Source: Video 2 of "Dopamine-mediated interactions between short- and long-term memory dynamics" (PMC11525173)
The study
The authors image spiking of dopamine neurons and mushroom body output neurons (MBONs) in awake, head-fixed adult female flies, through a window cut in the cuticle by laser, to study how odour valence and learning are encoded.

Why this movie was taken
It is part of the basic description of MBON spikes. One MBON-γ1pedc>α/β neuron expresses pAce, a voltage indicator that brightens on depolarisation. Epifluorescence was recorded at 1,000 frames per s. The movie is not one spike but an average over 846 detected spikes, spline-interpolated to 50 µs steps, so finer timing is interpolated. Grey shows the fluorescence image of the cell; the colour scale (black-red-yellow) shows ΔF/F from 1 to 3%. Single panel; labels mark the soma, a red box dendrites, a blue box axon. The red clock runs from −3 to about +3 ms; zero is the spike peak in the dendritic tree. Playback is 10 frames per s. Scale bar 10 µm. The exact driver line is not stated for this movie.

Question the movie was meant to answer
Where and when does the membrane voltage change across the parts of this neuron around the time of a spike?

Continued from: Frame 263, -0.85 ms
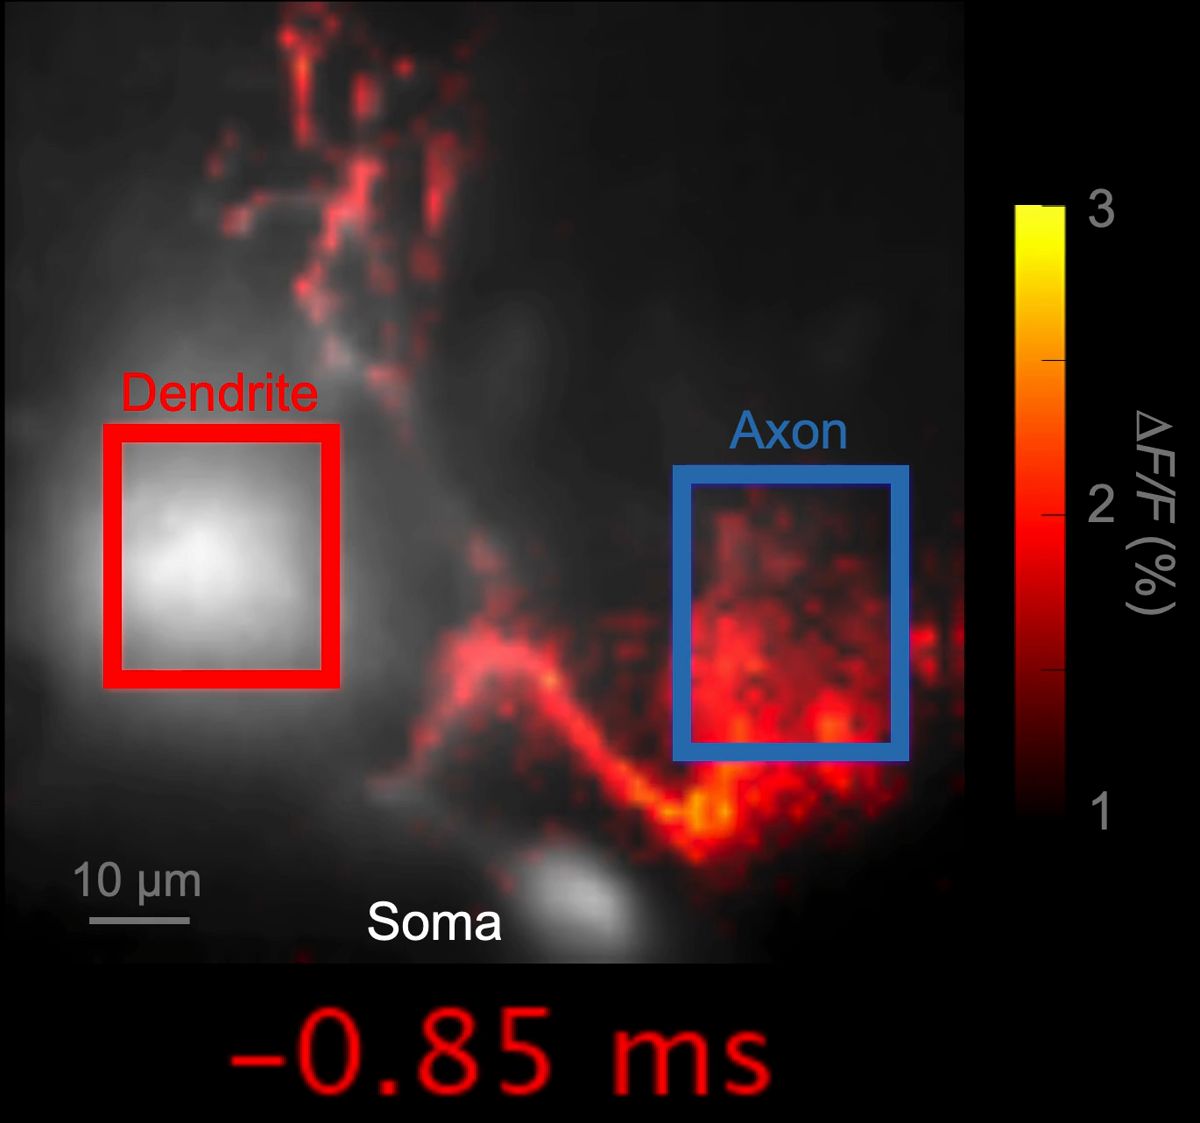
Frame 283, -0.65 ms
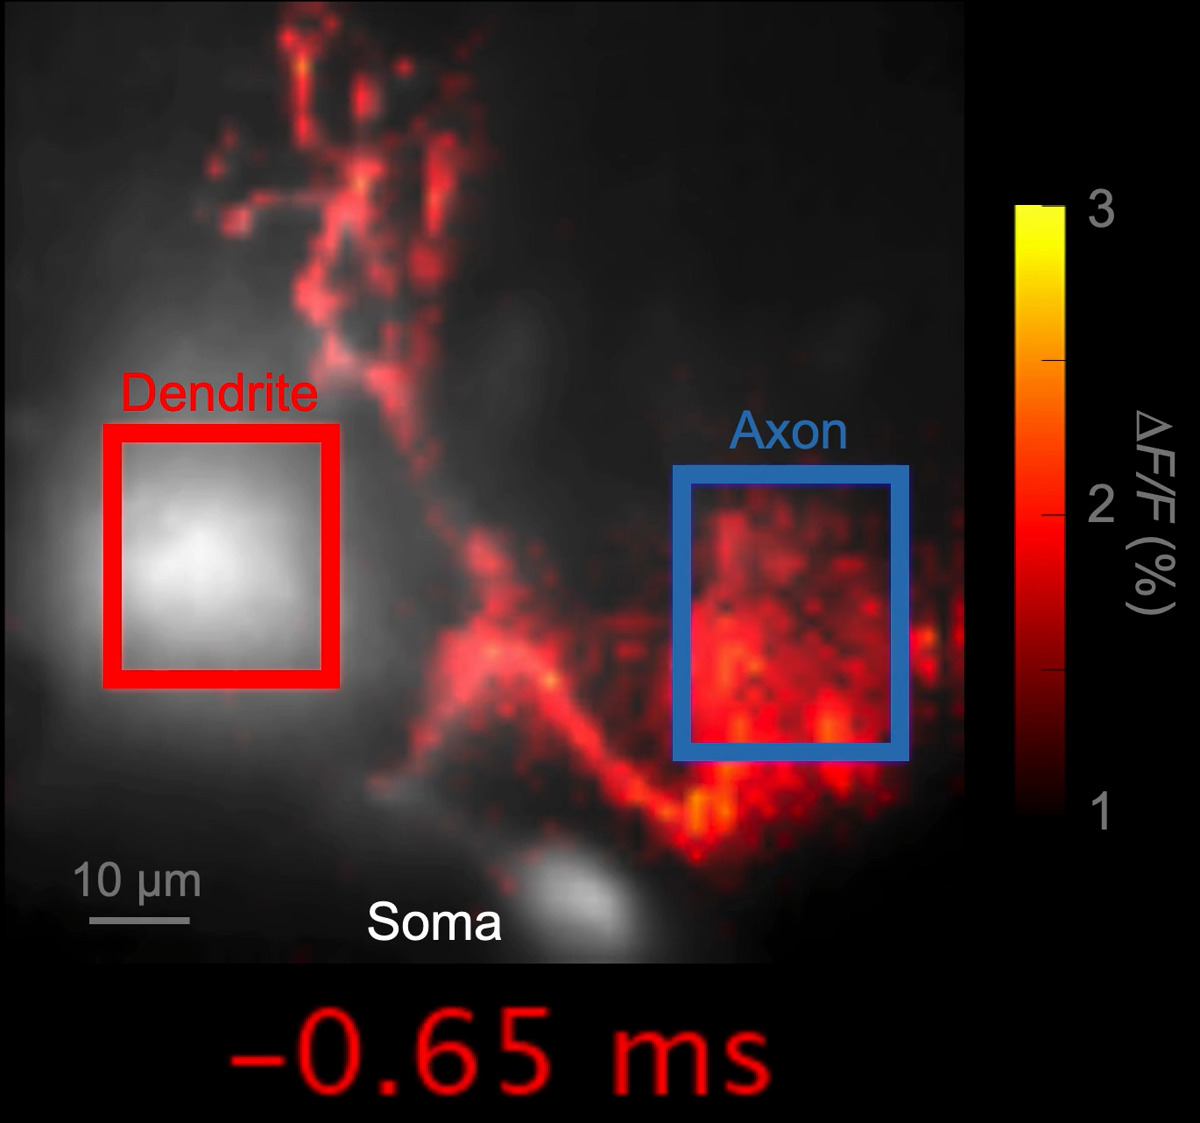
The spike now occupies a nearly unbroken path from the proximal axon, over the neurite's arch and up the trunk to the distant branches. The trunk fills in from both ends, leaving only a faint stretch in the middle. This shows the path along which the parts are probably coupled, but not the direction of travel. The late middle could be where depolarisation from the arch and from the branches meets, a weak signal crossing 1% late, or rows of the frame sampled at a different moment. The axonal arbor, the top of the arch and the branches also strengthen, so current is still charging membrane beyond the starting point.

The junction with the axonal arbor has begun to ease, from about 2.45% to 2.2% ΔF/F, as expected if sodium channels are inactivating and potassium current is catching up. The limb leading toward the soma barely advances. Dendrites and soma remain below 1%, although the dendritic peak is only 0.65 ms away, so the axon's displayed rise clearly leads theirs. That lead is still shorter than one camera sample, with timing interpolated.

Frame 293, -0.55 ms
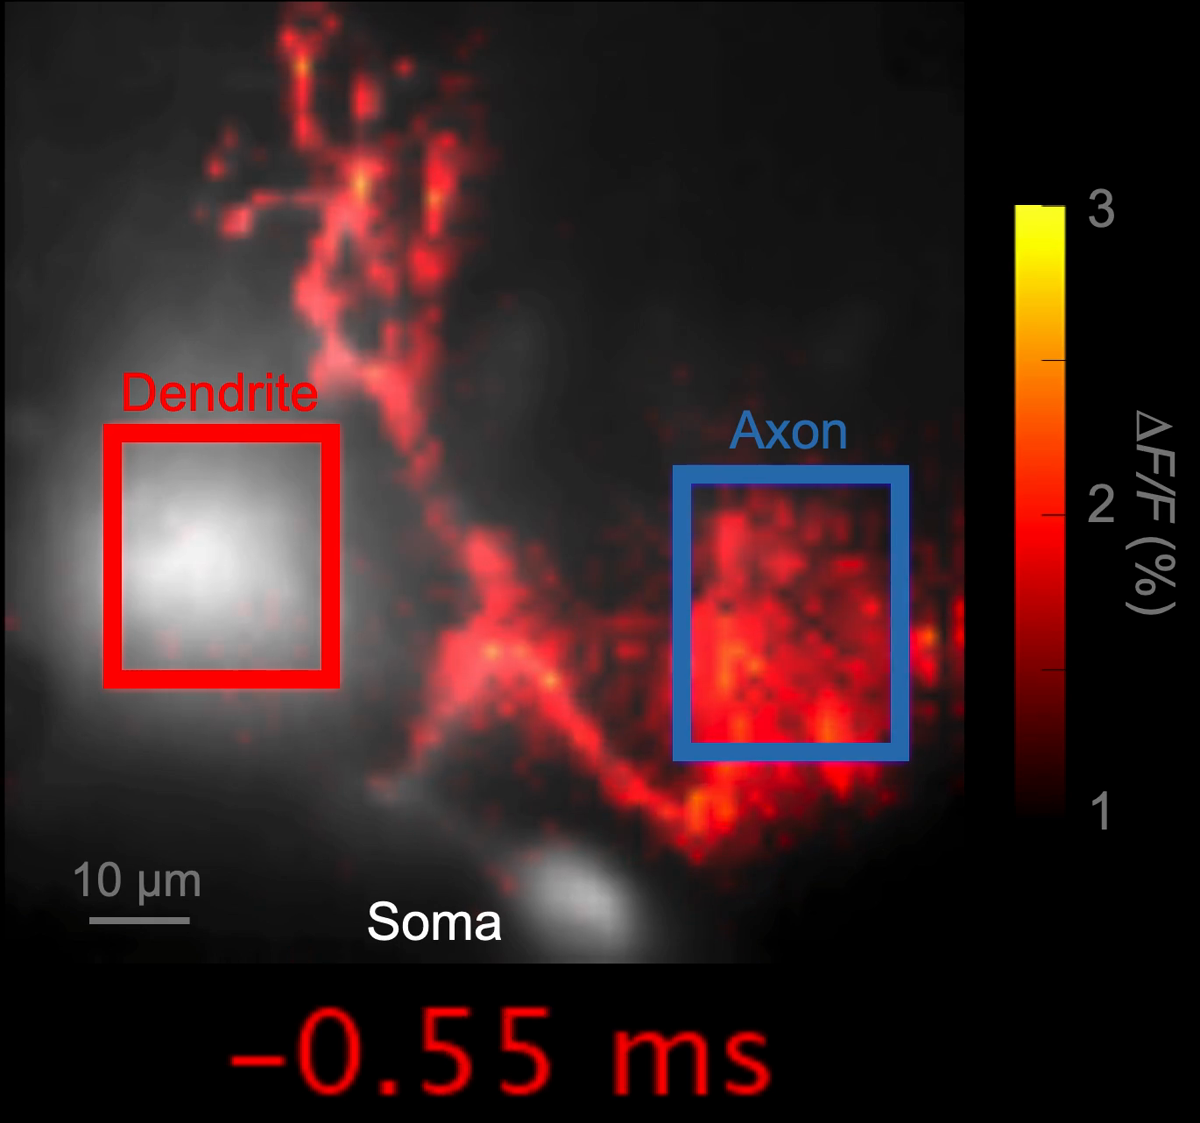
The spike's depolarisation now joins the proximal axon, the arch and the distant branches in one continuous path, as the last faint stretch of the trunk rises above 1% ΔF/F. That supports the trunk as their electrical link. The top of the arch and the distant branches keep strengthening, with spots in the branches passing 2%, while the axonal junction eases slightly. Peripheral membrane is therefore still charging as the starting region probably enters repolarisation, with sodium channels inactivating and potassium current growing.

The dendrites may be starting to follow: a few very faint specks appear at the lower edge of the tuft, on the side nearer the arch. This would fit current from the neurite reaching the dendrites, but the specks barely exceed threshold, and their persistence is weak evidence because neighbouring steps are interpolated. The soma remains below 1%.

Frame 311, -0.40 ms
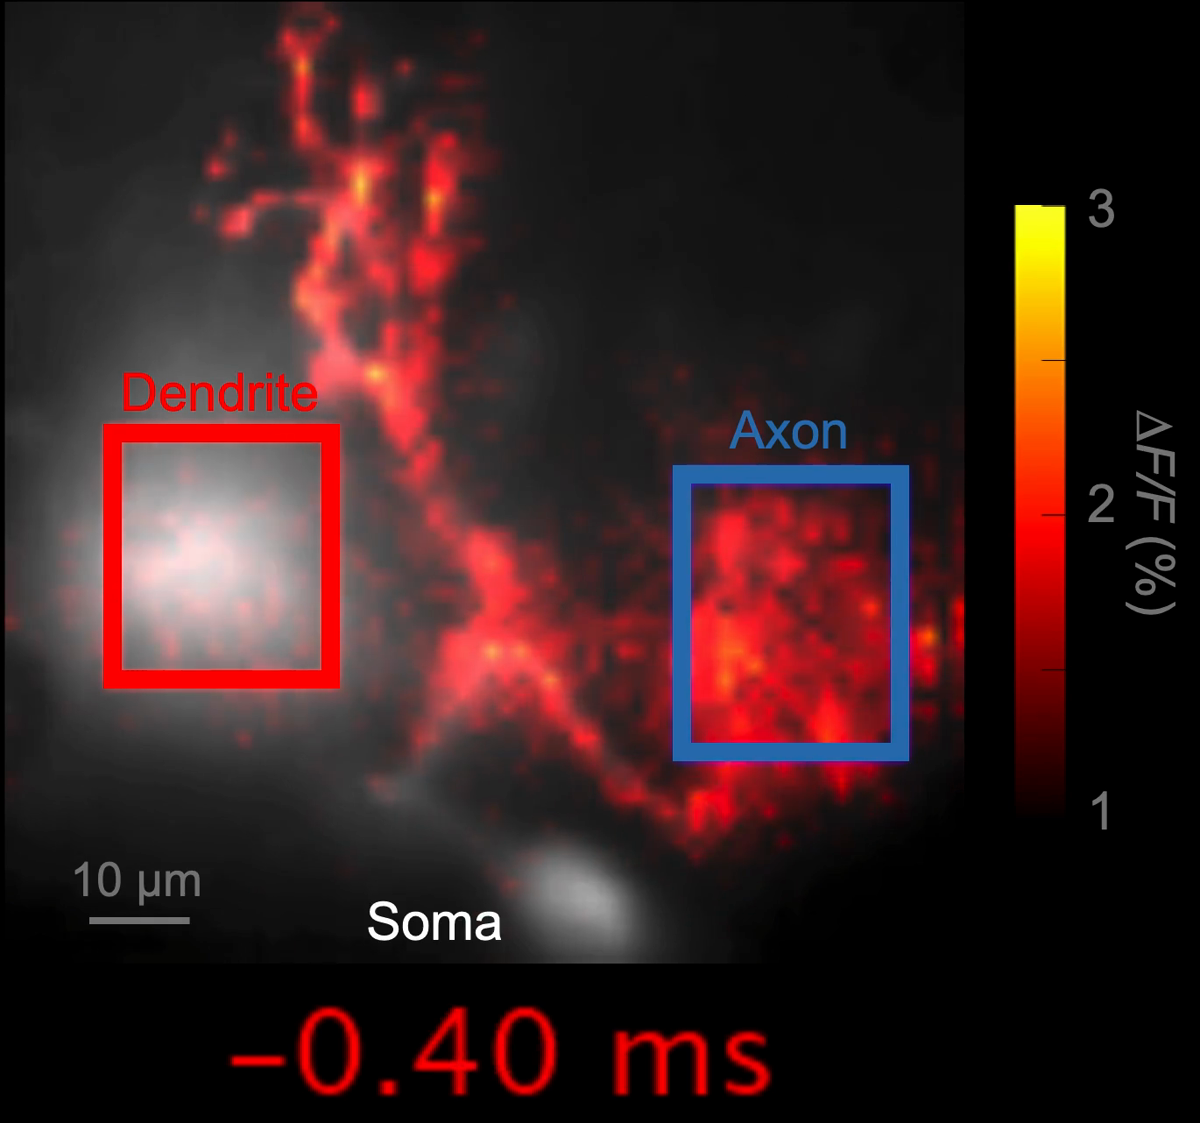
The spike now reaches the dendrites: from about −0.50 ms faint depolarisation just above 1% ΔF/F appears across much of the tuft, and it strengthens through −0.40 ms. It comes up as scattered patches, including in the tuft's centre, rather than as a front moving in from the arch side, so the earlier specks at the lower edge say little about the entry route. The tuft is probably charging almost as one electrical unit, though blurred light from overlapping branches would also hide any front.

The axonal junction meanwhile falls from just over 2% to about 1.8%, making its repolarisation clearer, probably through potassium current and sodium-channel inactivation. Dendrites rising as the axon falls fits a spike that starts in the axon and back-propagates, passively or actively. The trunk, the top of the arch and most of the distant branches are still gaining, by roughly 0.1 to 0.2% ΔF/F, so charge is still building along the path beside the dendrites; only the outermost tips have levelled off. The soma stays below 1%.

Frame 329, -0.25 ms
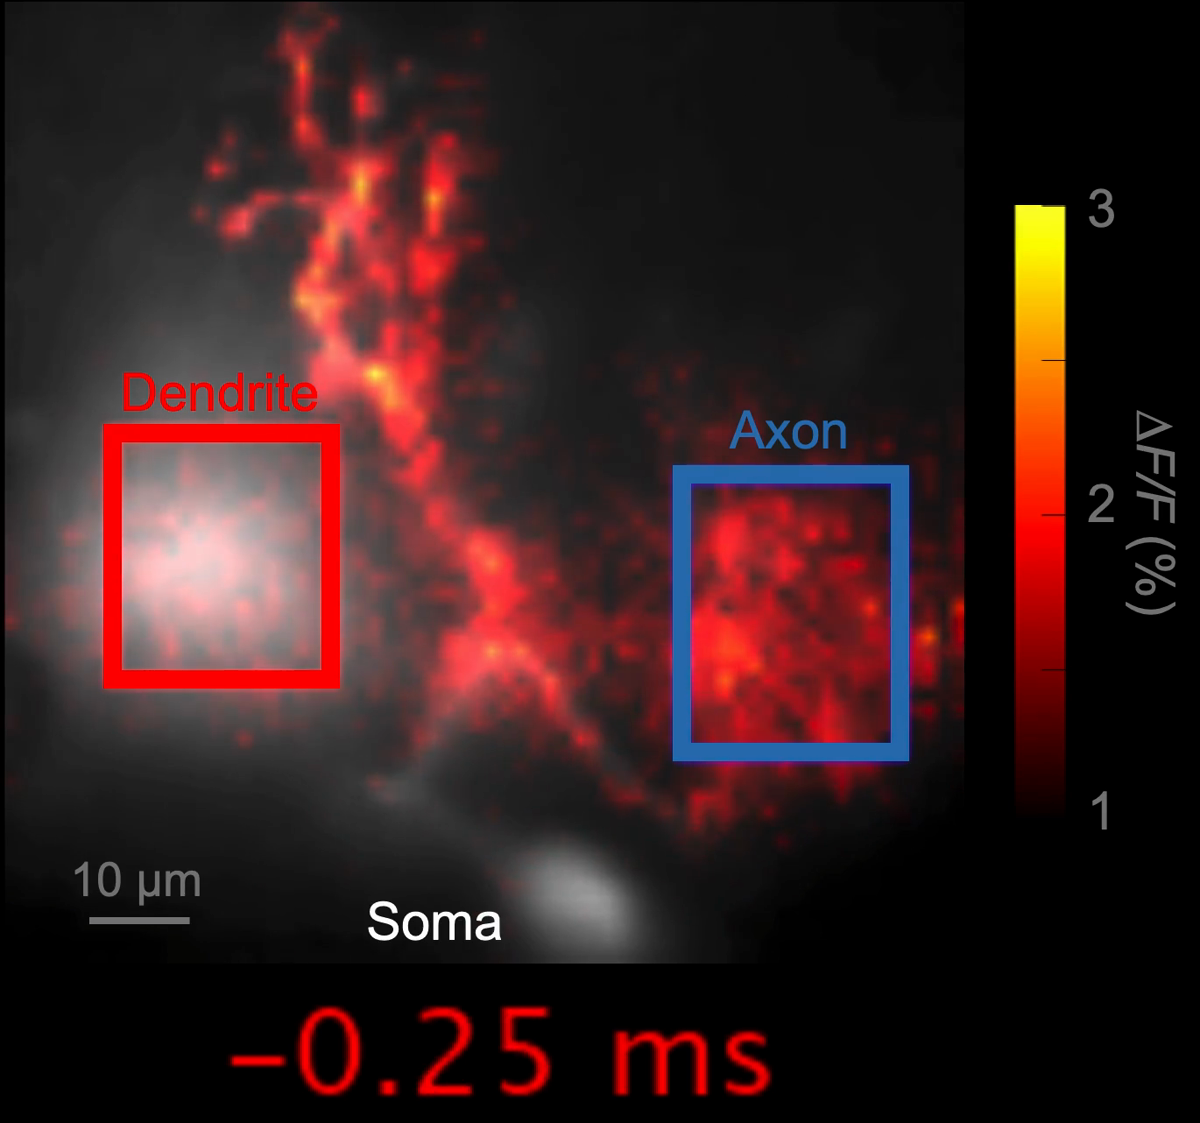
The spike is now repolarising where it first appeared while the dendrites and the trunk beside them keep charging. The junction with the axonal arbor falls from about 1.8% to roughly 1.4% ΔF/F, and a stretch of neurite beside it drops to near or below 1%, while the limb nearer the arch stays higher. The axonal arbor fades from its base, while its upper part holds. Recovery therefore begins where the depolarisation began, as expected if sodium channels inactivated first, and potassium current grew first, near the initiation site.

Depolarisation fills the dendritic tuft more evenly and slightly past its edges, which may be blurred light, but it stays only a little above 1%. The top of the arch holds near its highest level while both of its limbs fade, and the upper trunk climbs past 2%, so either could still be supplying current to the dendrites, though the frames cannot show whether dendritic channels add their own. The distant branches hold or gain slightly except at their outermost tips, which begin to ease. The soma remains below 1%, so any invasion there is too small or diluted to display.

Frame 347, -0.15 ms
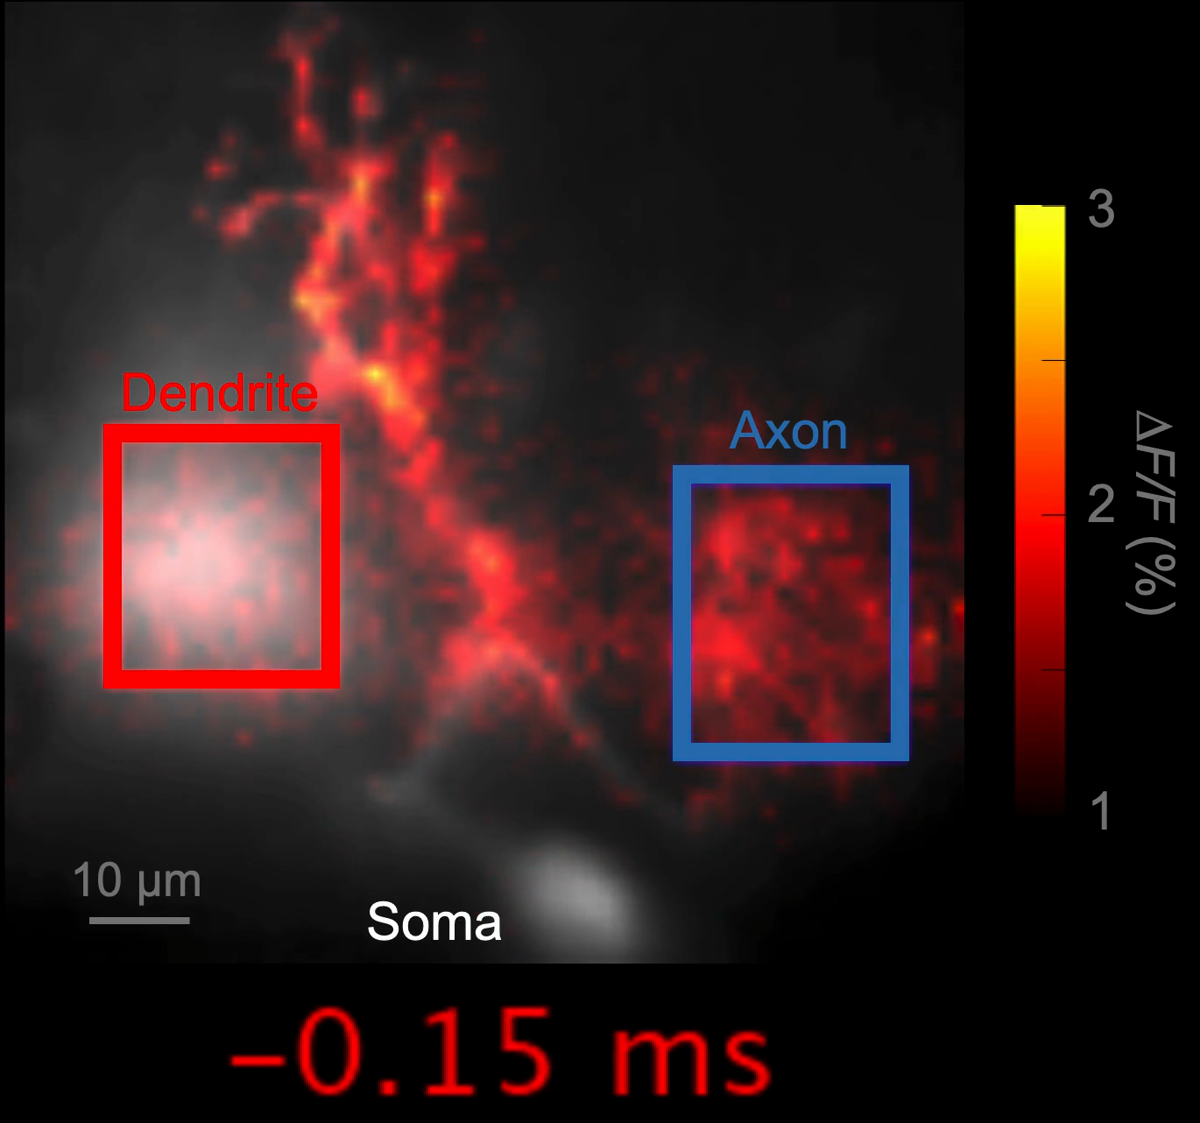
Repolarisation is now spreading from the spike's starting region toward the arch, while the dendrites near their peak. The axonal junction drops from about 1.5% ΔF/F to scattered specks barely above 1%. The adjoining stretch of neurite goes below threshold, and the signal weakens up to the arch, including the limb leading toward the soma. Potassium current is probably outweighing the inactivating sodium current there. The axonal arbor dims more gradually and stays mostly above 1%, so its terminals may remain depolarised slightly longer than the neurite feeding them.

The dendritic tuft holds or gains slightly, still only a little above 1%. A passive dendrite can keep charging from the neurite only while the neurite is more depolarised. The trunk and upper arch remain near 2%, so passive spread is still possible, but diluted dendritic ΔF/F prevents direct comparison of the voltages. The distant branches have only begun to ease, and the soma shows no displayed spike.

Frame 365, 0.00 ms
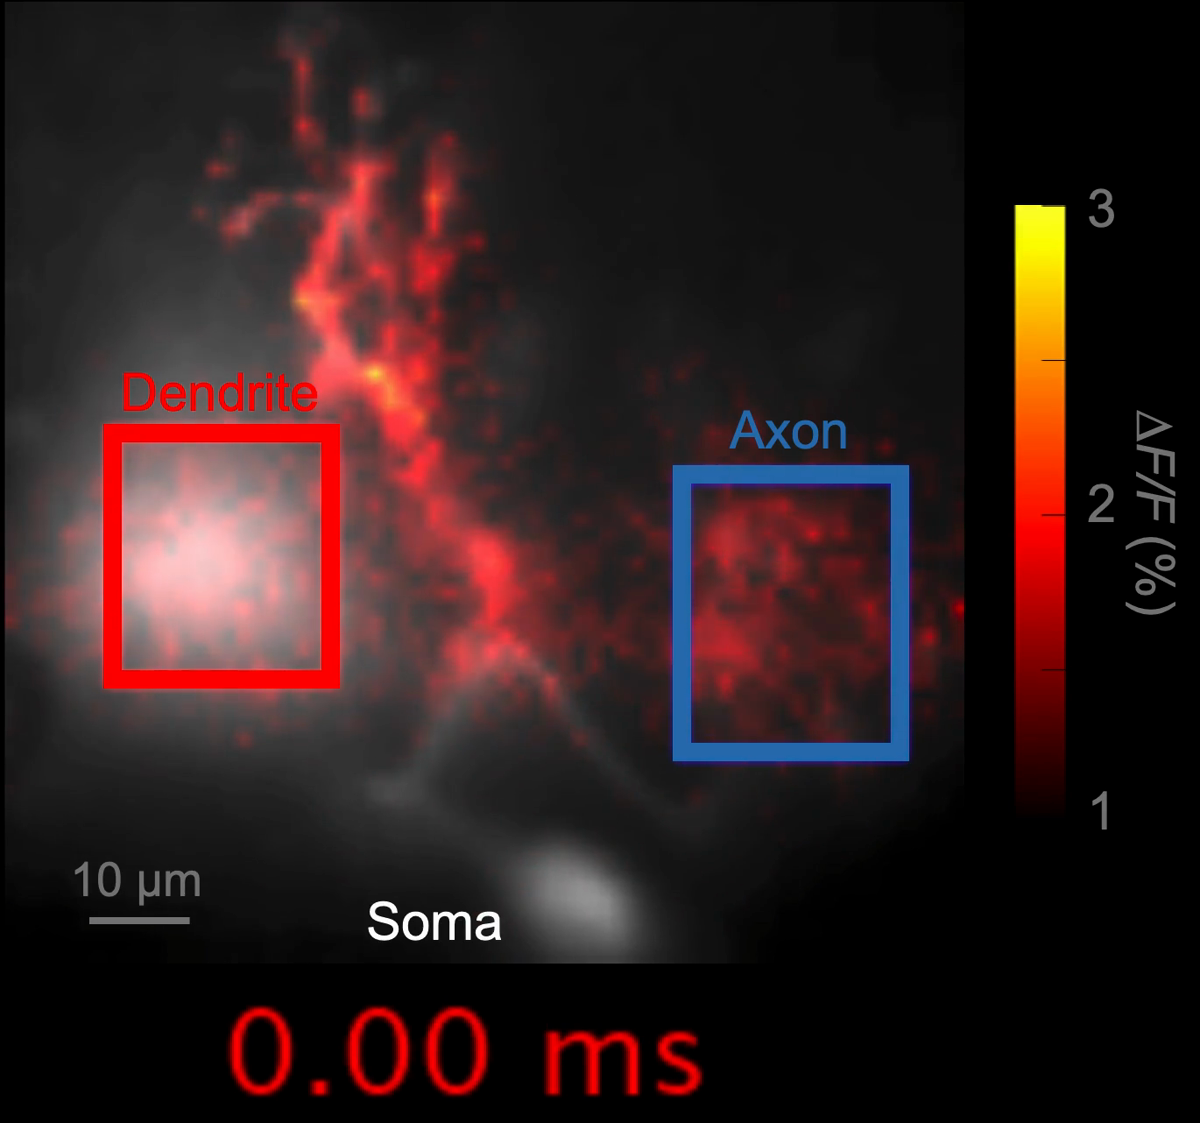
The spike now peaks in the dendrites, the movie's zero point, while the membrane where it first appeared has already recovered below display threshold. The axonal junction loses its last clear signal and the neurite beside it stays under 1% ΔF/F. The junction was strongest around −0.95 ms, but part of that lead may reflect camera rows sampled at different moments. A safer comparison is between axonal branches and dendrites at the same level of the frame: those branches peaked about 0.25 to 0.3 ms before the tuft. The order still supports back-propagation, but the full delay from the junction is uncertain.

At the peak, current entering the dendrites balances what leaks out. The trunk, still near 2% though easing, could supply that current, so no dendritic spike generator is required or excluded. The axonal arbor fades further but outlasts its feeding neurite, and the distant branches now fall clearly as well, their outer tips furthest. The soma shows no displayed response.

The back-propagated spike may not be needed for learning: from other work, dopamine-driven depression of Kenyon cell synapses is independent of the output neuron's own activity (PMC9934445).

